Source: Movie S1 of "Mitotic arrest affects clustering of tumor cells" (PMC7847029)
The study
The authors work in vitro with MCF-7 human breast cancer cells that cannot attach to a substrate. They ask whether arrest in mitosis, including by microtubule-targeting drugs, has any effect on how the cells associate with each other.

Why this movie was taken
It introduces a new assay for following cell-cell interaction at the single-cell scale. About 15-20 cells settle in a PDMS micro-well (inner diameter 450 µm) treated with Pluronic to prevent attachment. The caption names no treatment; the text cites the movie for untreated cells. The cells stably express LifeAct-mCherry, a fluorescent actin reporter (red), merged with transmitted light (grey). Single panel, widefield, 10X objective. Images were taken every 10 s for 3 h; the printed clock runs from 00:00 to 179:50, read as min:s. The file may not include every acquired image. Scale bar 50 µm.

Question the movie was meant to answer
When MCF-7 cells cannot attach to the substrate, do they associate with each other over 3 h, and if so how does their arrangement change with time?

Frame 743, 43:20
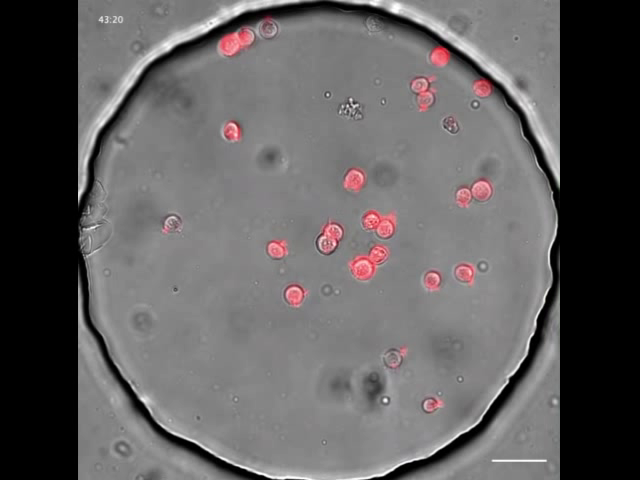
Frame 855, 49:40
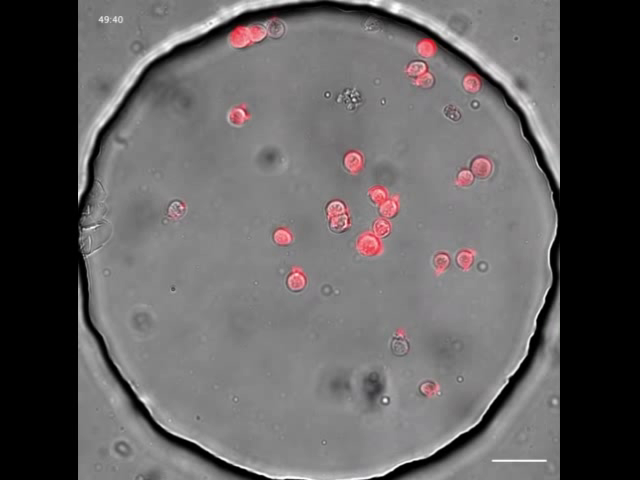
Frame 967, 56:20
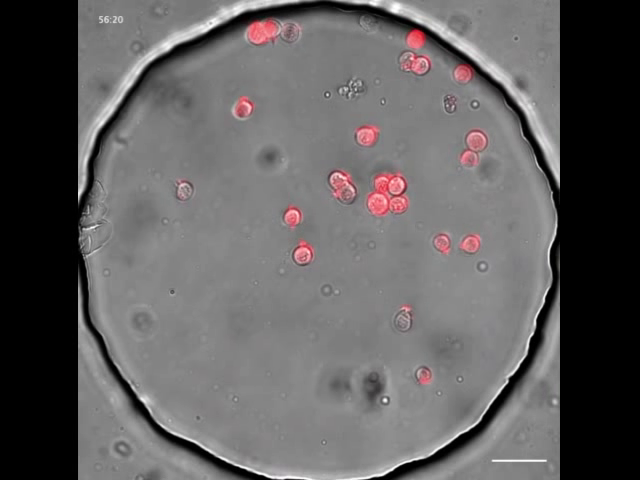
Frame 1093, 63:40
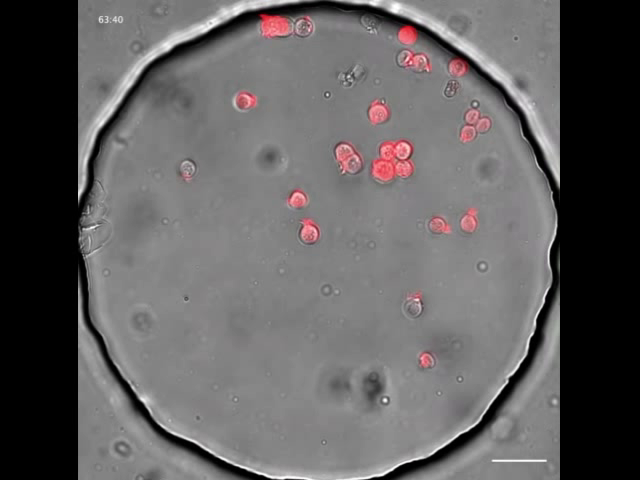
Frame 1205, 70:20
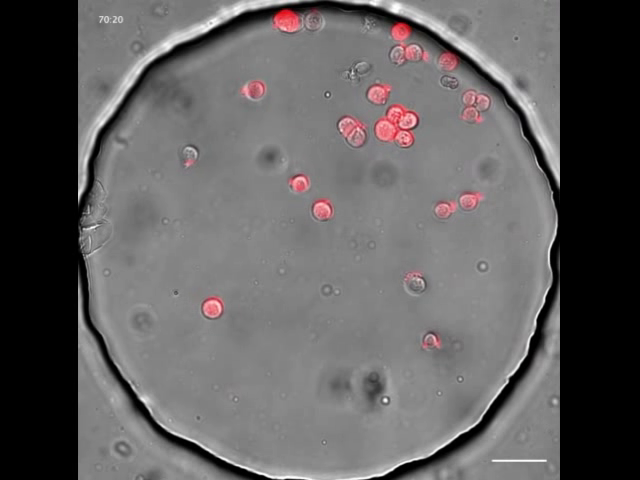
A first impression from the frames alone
A floating single cell keeps one actin-rich pole, which goes from leading to trailing. Seen: the body is dim while a LifeAct-bright tuft sits on one side. The tuft is mainly on the wallward, leading side around 56-64 min. The cell looks teardrop-shaped near 72:00, and from about 82 min the tuft is mostly on the rear or side until the end. The cell keeps drifting the same way, and another dim single at the left also often has a one-sided tuft. Inference: suspended cells can hold a long-lived single pole without substrate or neighbour, and it does not propel them. The pole could decide which side of a cell can capture a neighbour. Rolling or tail-like dragging by drift could also set its position.

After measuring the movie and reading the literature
Floating cancer cell keeps one actin-rich side
One drifting breast cancer cell that cannot stick to anything carries its actin-rich protrusions mostly on one side for three hours; that side starts at the back, swings to the front and returns to the back, with no sign that it drives the drift.

First the gaps. Drift could not be reversed, the pole's molecules are unlabelled, and no neighbour contact at the pole was available, so what places the pole and what it does are untested. The one mechanism test I could run, body rotation, came out weak.

What is seen: a dim MCF-7 cell that cannot attach carries a LifeAct-bright tuft to one side. In 441 samples the red centroid lies a median 7.8 px from the centre of a body of about 9 px radius, above 4 px in 95% (34); a round cell without a tuft gives 2.1-2.3 px (25, 30). Angle autocorrelation is high late in the track (21), but a round cell scores as high (25), so the evidence is offset and visible tufts, not autocorrelation.

The story told was incomplete. The tuft was at the rear in 85% of samples from 0 to 25 min (25), led in 100% at 45-65 min and never after 85 min (21): roughly one full turn between 20 and 85 min (30). It split in two at 74-79 and 113-122 min (34), so 'one pole' is an approximation.

It does not visibly drive the cell. Speed did not follow pole side and residual motion along the pole was near zero (30). One CK666 cell and one latrunculin cell, without a stable pole, drifted as fast in body radii (24).

It repeats in the only control movie, one cell, whose tuft was at the rear in all of the last 20 min (37). In the main movie, cell B does this only for a time and small cell C changes sides (30); Fig. 6d shows a control cell with several protrusions (16). Two of four scored cells ending at the rear is only a hint of a drag-tail effect.

Does the body turn with the pole? In the control movie short-term texture and pole turns correlate above the 95% null in 9 of 10 settings but above its maximum in only 4, and net turns disagree (-40 to 144 versus about 162 degrees); the method recovers an injected 270 degrees as 172-298 (37). Co-rotation is suggested, not shown, and cannot be tested in cell A at 10x.

The source paper shows one-sided tufts in Figs 4b and 5a (12, 13), measures aspect ratio (15, 38), and I found no discussion of polarity. Lorentzen et al. (PMC5830403) already described an F-actin and ezrin pole kept for hours by suspended tumour cells on non-adhesive plates, including breast carcinoma, and proposed that it mediates first attachment (27, 32). The core finding is known; only the pole's angle to drift is left as new, from very few cells.

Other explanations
1. Passive weathervane: the tuft acts as a drag tail and settles downstream (about 25% as a contributor). For: A after 85 min (0% leading) and S2 after 40 min (100% rear), B at 60-90 min. Against: A's tuft left the rear and led for 20-25 min at nearly unchanged drift direction; B was at the side by 90-110 min; C is leading in 43% and rear in 23%. No test with reversed drift is possible. 2. Continuous rolling on the floor: not the sole cause; rolling without slip would give about one turn per 25 min (inference), yet A's pole has no leading samples for over 90 min. 3. Propulsion by the pole: no support, though small forces cannot be excluded and speeds in different wells are only loosely comparable. 4. Imaging artefact (channel offset, rim shading): gives 2.1-2.3 px in round E, too small for A's 7.8 px, and A's tufts lie outside the body; it may explain D, F and H. 5. Wandering of the tuft around a non-rotating body: not excluded. 6. Pole decides neighbour capture: untested; no contact between A and a neighbour was seen in its sampled crops.

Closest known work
PMC5830403 (Lorentzen 2018, opened in passages), nearest: detached tumour cells keep one pole of ezrin, F-actin and folded membrane; on non-adhesive poly-HEMA 'most cells maintained their poles over hours, while only few cells displayed dynamic poles'; F-actin polarity in several tumour types including breast carcinoma; MCF-7 in the Methods list; poles sometimes protruding; pole makes first attachment. Same: a long-lived actin pole in suspension and its proposed role in contact. Left as new: only the pole's angle to drift (rear-front-rear in A, front/side-rear in S2) and that drift does not follow it. I could not see its Supplementary Table 1 with per-line numbers. PMC6744547 (review, opened in passages): same concept. PMC3212573 (opened in passages): suspended Dictyostelium swim with pseudopods at about 3 um/min; differs, no propulsion seen here. PMC10300155 (TRPV4, abstract only).

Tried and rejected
Withdrawn: my earlier claim that S2's body texture and pole turned by a similar net amount (144 versus 163 deg); over 10 settings the net texture turn ran from -40 to 144 deg. Rejected as a discriminator: angle autocorrelation, since an untufted cell scores as high. Size-thresholded tracking lost the cell (10); a ring template was used (14). The first pass lost cell C at about 77 and 134 min (25) and was redone (30), which also misplaced A near 25 min; C's orientation is uncertain. The first texture test included the tuft (26). A paper on protrusions as drag tails was searched for and not found (29).

